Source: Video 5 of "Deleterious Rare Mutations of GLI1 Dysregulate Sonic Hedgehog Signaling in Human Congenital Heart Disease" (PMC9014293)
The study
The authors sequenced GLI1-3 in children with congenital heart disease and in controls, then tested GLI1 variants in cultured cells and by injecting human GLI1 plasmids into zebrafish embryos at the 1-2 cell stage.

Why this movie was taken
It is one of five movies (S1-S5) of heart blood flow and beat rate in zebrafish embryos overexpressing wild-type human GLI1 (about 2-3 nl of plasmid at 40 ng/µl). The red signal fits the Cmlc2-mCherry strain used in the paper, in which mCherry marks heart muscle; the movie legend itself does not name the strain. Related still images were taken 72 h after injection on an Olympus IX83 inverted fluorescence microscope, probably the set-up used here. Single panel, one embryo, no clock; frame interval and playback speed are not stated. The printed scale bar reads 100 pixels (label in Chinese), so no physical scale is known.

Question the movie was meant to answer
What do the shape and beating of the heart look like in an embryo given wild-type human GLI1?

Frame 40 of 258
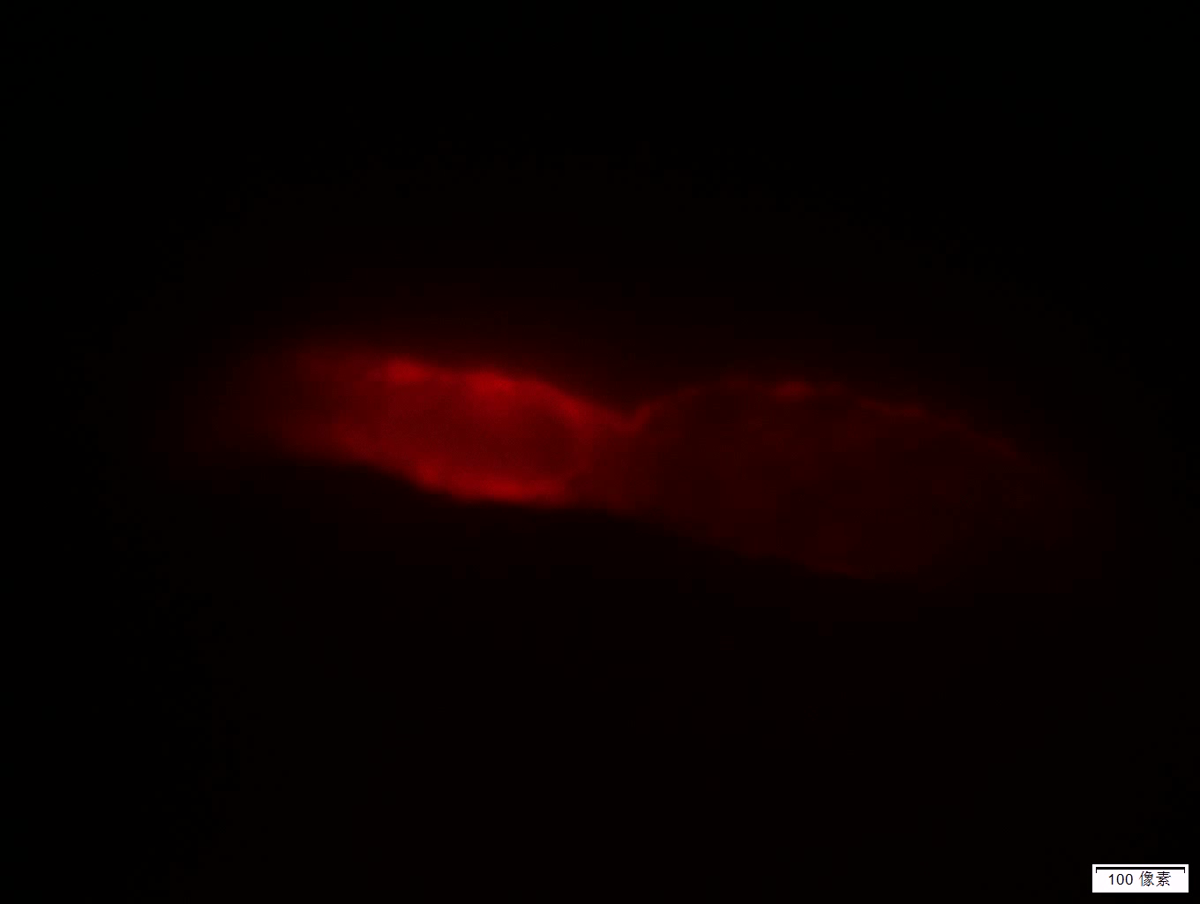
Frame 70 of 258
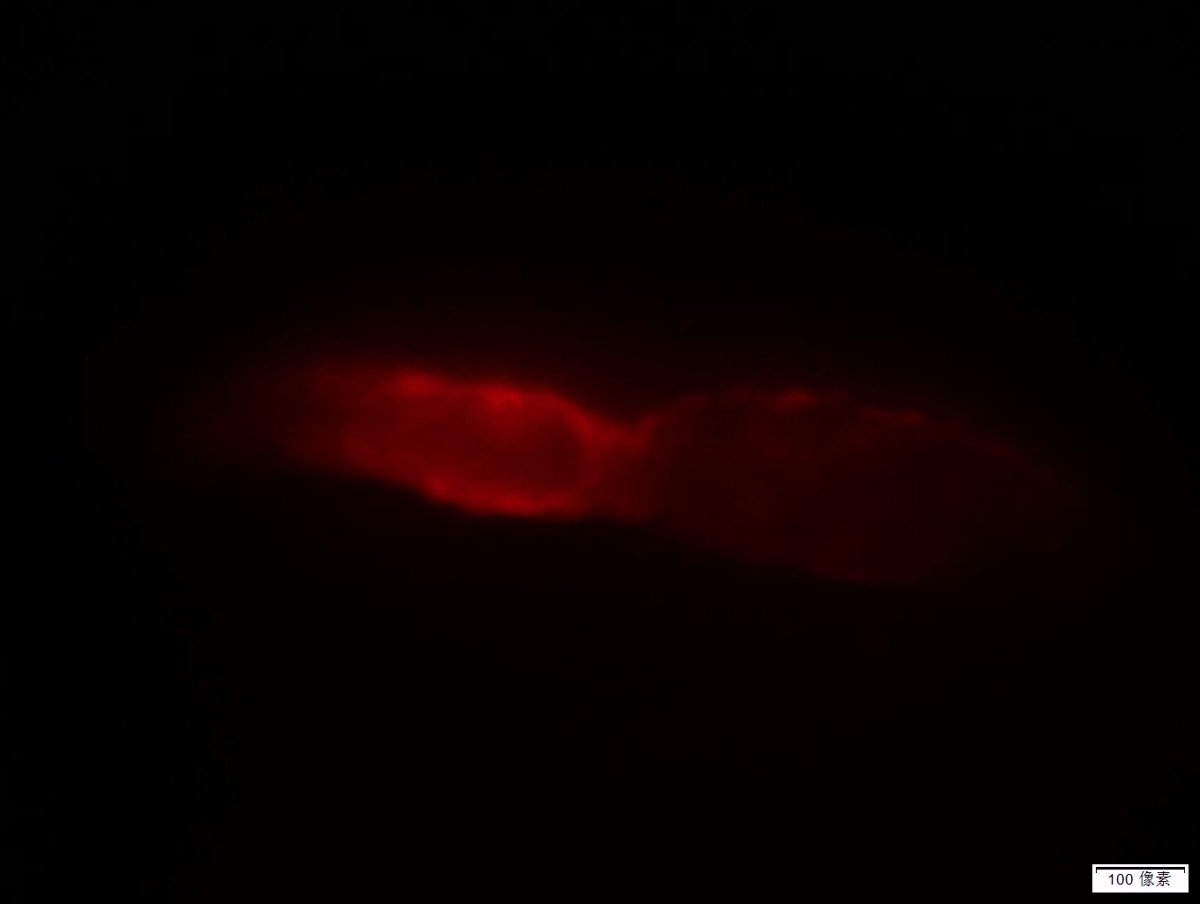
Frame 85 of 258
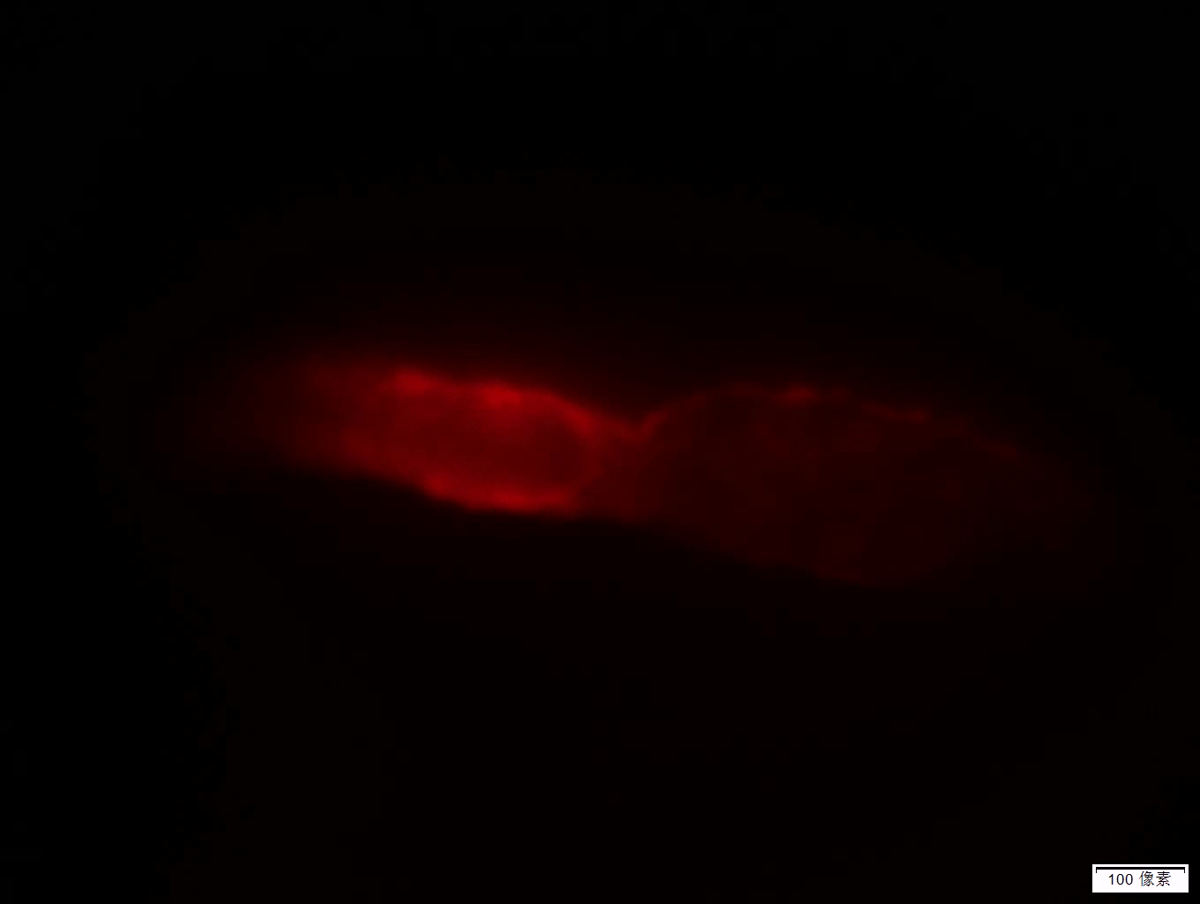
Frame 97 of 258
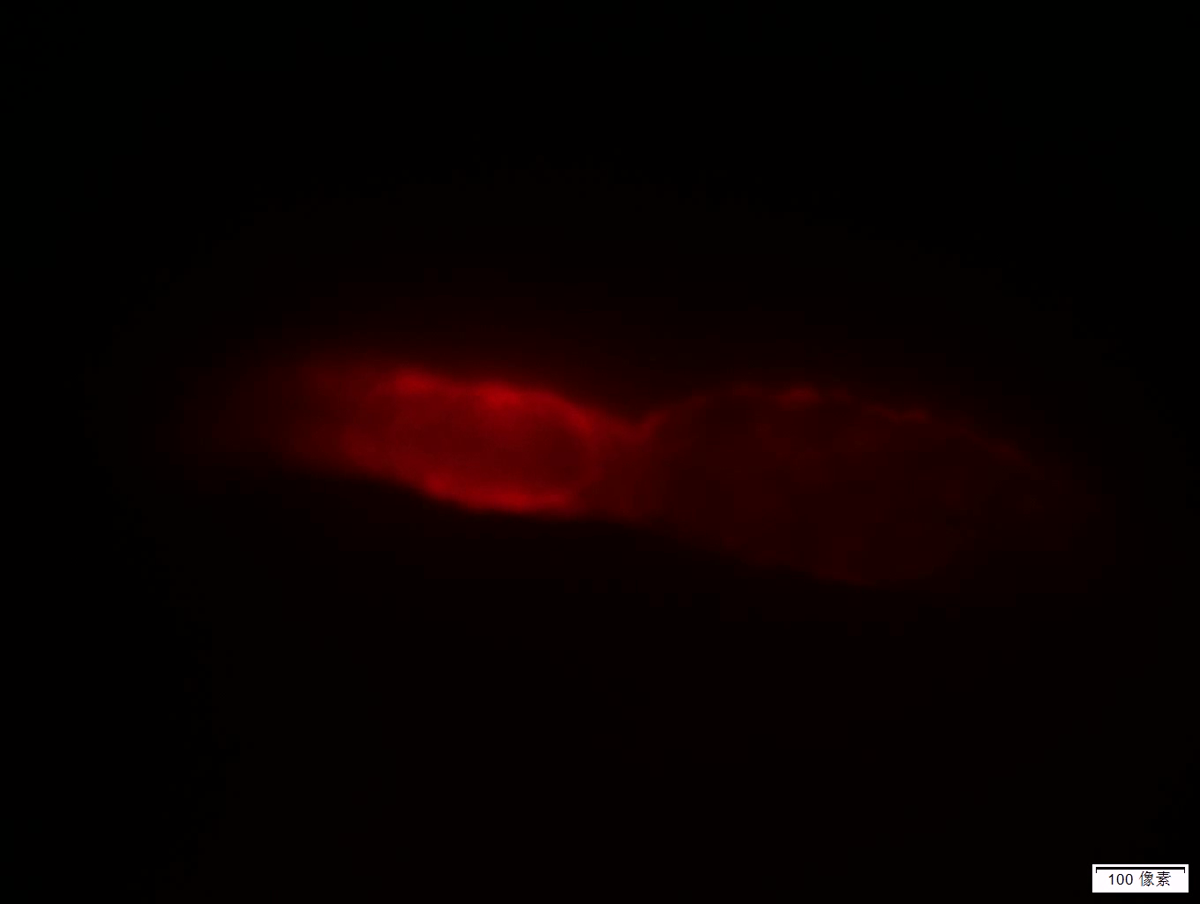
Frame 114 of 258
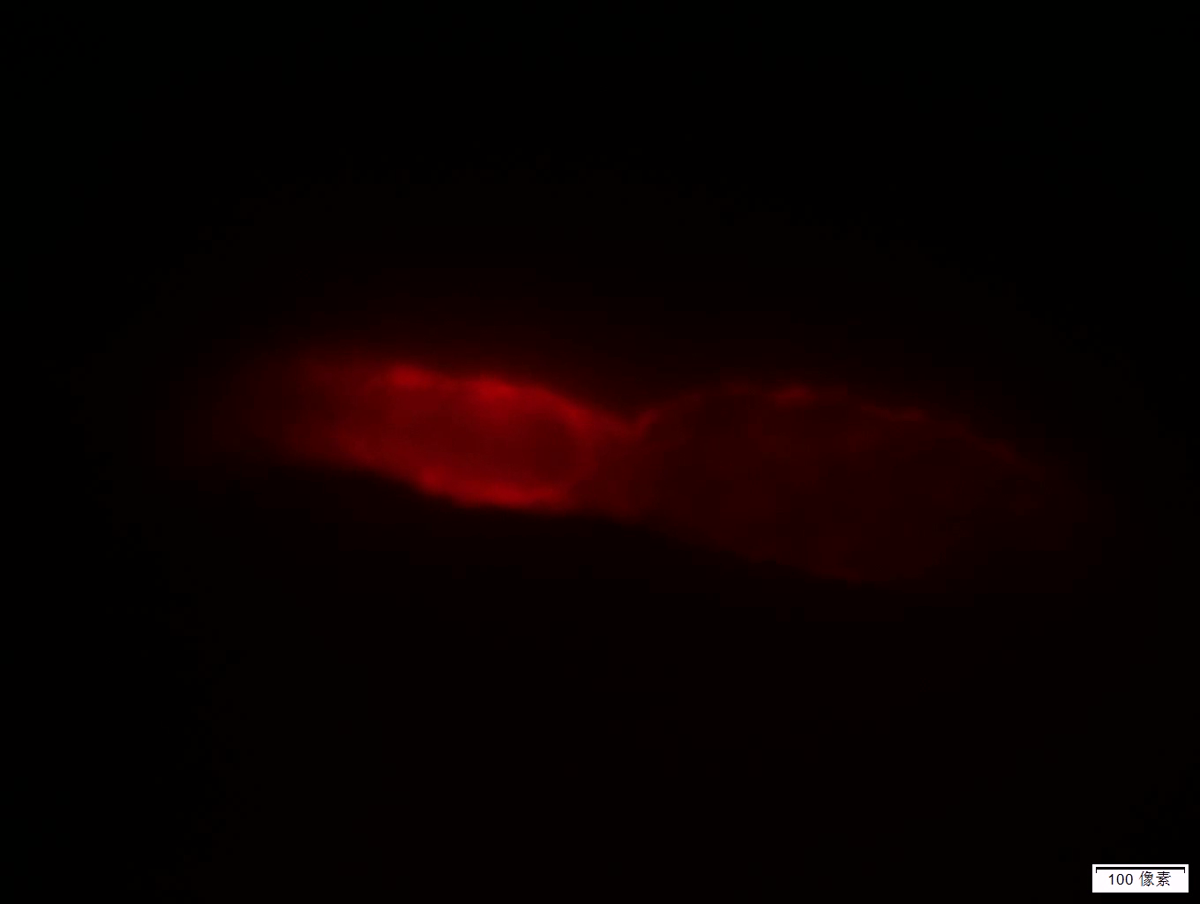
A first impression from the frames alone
The ventricle shortens slightly while its middle widens, so its outline barely empties. Seen: at systole the canal end is drawn toward the outflow, long-axis shortening is only about 5 percent and the middle becomes about 6 percent wider, while the dimmer lumen stays visible. Established: an ejecting ventricle normally narrows as well as shortens. Inference: the muscle is mainly reshaping or moving the chamber, through weak circumferential shortening, disorganised myofibrils, rotation, or a stroke directed along the line of sight. The interior brightens during systole, which could mean walls closing or thickening in depth, so true ejection could be larger than the outline suggests.

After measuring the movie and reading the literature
Ventricle outline bulges mid-chamber during each beat
In one malformed fish heart, all eight recorded beats make the outer outline of the pumping chamber about 9-10% wider in the middle and about 3% shorter, so the outline hardly shrinks, but the dark gap inside does narrow at most places, so how much blood is pumped cannot be judged from this flat view.

What decides the biology cannot be tested here: there is no depth, no clock, no labelled blood, and the outflow end is out of focus. The claim kept is therefore narrow. In one embryo, in 8 of 8 beat peaks, the outer outline of the ventricle widens in its middle by 9-10% on average, while its in-focus length falls by 3.4% and the area between tracked walls changes by +1.8%. Edge and half-maximum widths agree at the two middle stations. Synthetic controls show that narrowing would have been found and that a pure shift gives none.

Several measurements go the other way. The dark gap inside the ventricle narrows in 8 of 8 beats at three of four stations, by 10-29% on average. The bright wall lines move apart at only one of two middle stations. Dense optical flow did not show the widening, though it also missed part of the movement. So the first reader is right about the outline, but 'barely empties' is not shown, and the brightening in the interior is about 1% once followed with the tissue.

Timing, in seven tabulated beats, gives a partial order. Atrial narrowing comes first in the five beats where it was caught; canal brightening, then slight base narrowing with mid widening, and shortening appear in seven of seven. A last step, brightening of the outflow end, failed its test: in a box following the tissue it darkened in seven of seven beats. No wave through to the outflow is claimed.

The leading explanation is weak reshaping of a stretched ventricle, its base tightening a little before the rest (about 40%). A stroke along the line of sight is a serious rival. So is delayed filling, which movie S3 made stronger: there the ventricle swells after the atrium shrinks, with a similar delay. But S3 swells in all directions by about a third and then contracts below rest, while S5 shortens and keeps its area. None of the four other movies clearly repeats the S5 pattern; S1 and S2 narrow plainly by line measures.

The paper names abnormal flow and beat rate but no wall-motion measurement was found; Figure 5C shows this heart only as a still. The nearest opened paper, PMC6826023, already warns that 2D diameters depend on view and miss regional wall motion. What is left is a measured example of that limit. Cause, myofibril state and any role of GLI1 remain untested. Volume imaging with labelled red cells would decide.

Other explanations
1. Stroke partly along the line of sight or oblique view, about 27%. For: gap narrows at three of four stations and wall images broaden. Against: nothing in one view excludes it. Brightness cannot test it: widefield light does not change when the same muscle thickens in depth (established optics).
2. Delayed filling after the atrial beat, about 18%. For: S3 shows ventricular expansion peaking 2-4 frames after atrial narrowing begins, a delay like that in S5; small all-over widening (+1 to +2% at most stations, area +2.5%) at frame 70. Against: S5 area is only +1.8% at peak and length falls, whereas S3 expands in all directions; at peak atrial narrowing the S5 middle is 0.9-2.0% narrower in 5 of 5 beats where that peak was caught; S5 never shows S3's later dip below rest.
3. Roll about the long axis, about 8%. Against large roll: correlations at least 0.974; a few degrees not excluded.
4. Defocus or compression artefact, about 7%. For: wall lines dim, held frames. Against; 8 of 8 beats.
Myofibril disorder would be a deeper cause of the leading explanation and is untestable here.

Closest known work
Nearest opened: PMC6826023 (passages). It states that fractional shortening from 2D diameters varies with viewing angle, assumes diameter tracks volume, and raises regional wall-motion abnormality as a problem. Same: the exact limit met here. Left as new: one measured example of mid-chamber outer widening in a GLI1-injected heart.
PMC3751826 (passages opened): tube-like hearts at 20-30 hpf beat peristaltically, atrium then ventricle; ventricular motion called simple contraction; no mid-chamber bulge in passages read.
PMC8284633, PMC10283270 (passages opened): regional wall motion by light-sheet; this case not in passages read.
PMC8576398 (passage opened): not relevant.
PMC10716988 (abstract only): human single ventricles, early shortening then rebound stretch from regional delay.
PMC2291041 (abstract only): edge detection of zebrafish embryonic ventricular wall motion.

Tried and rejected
Base-to-outflow wave: dropped, because the outflow brightening changed sign in a tissue-following box. Dense optical flow: conflicted with landmarks and under-tracked. Threshold areas: merged neighbouring structures; rough check only. Interior brightness as evidence of wall closure: only about 1% with tissue, and not informative in widefield. Single-column widths at 80-120 and 500 px: unstable. S3 ventricle-along, S3 atrium and S4 long lines: edge jumps, not used. S3 as a repeat: rejected. Heart rate and ejection fraction: not obtainable without time and depth scales.

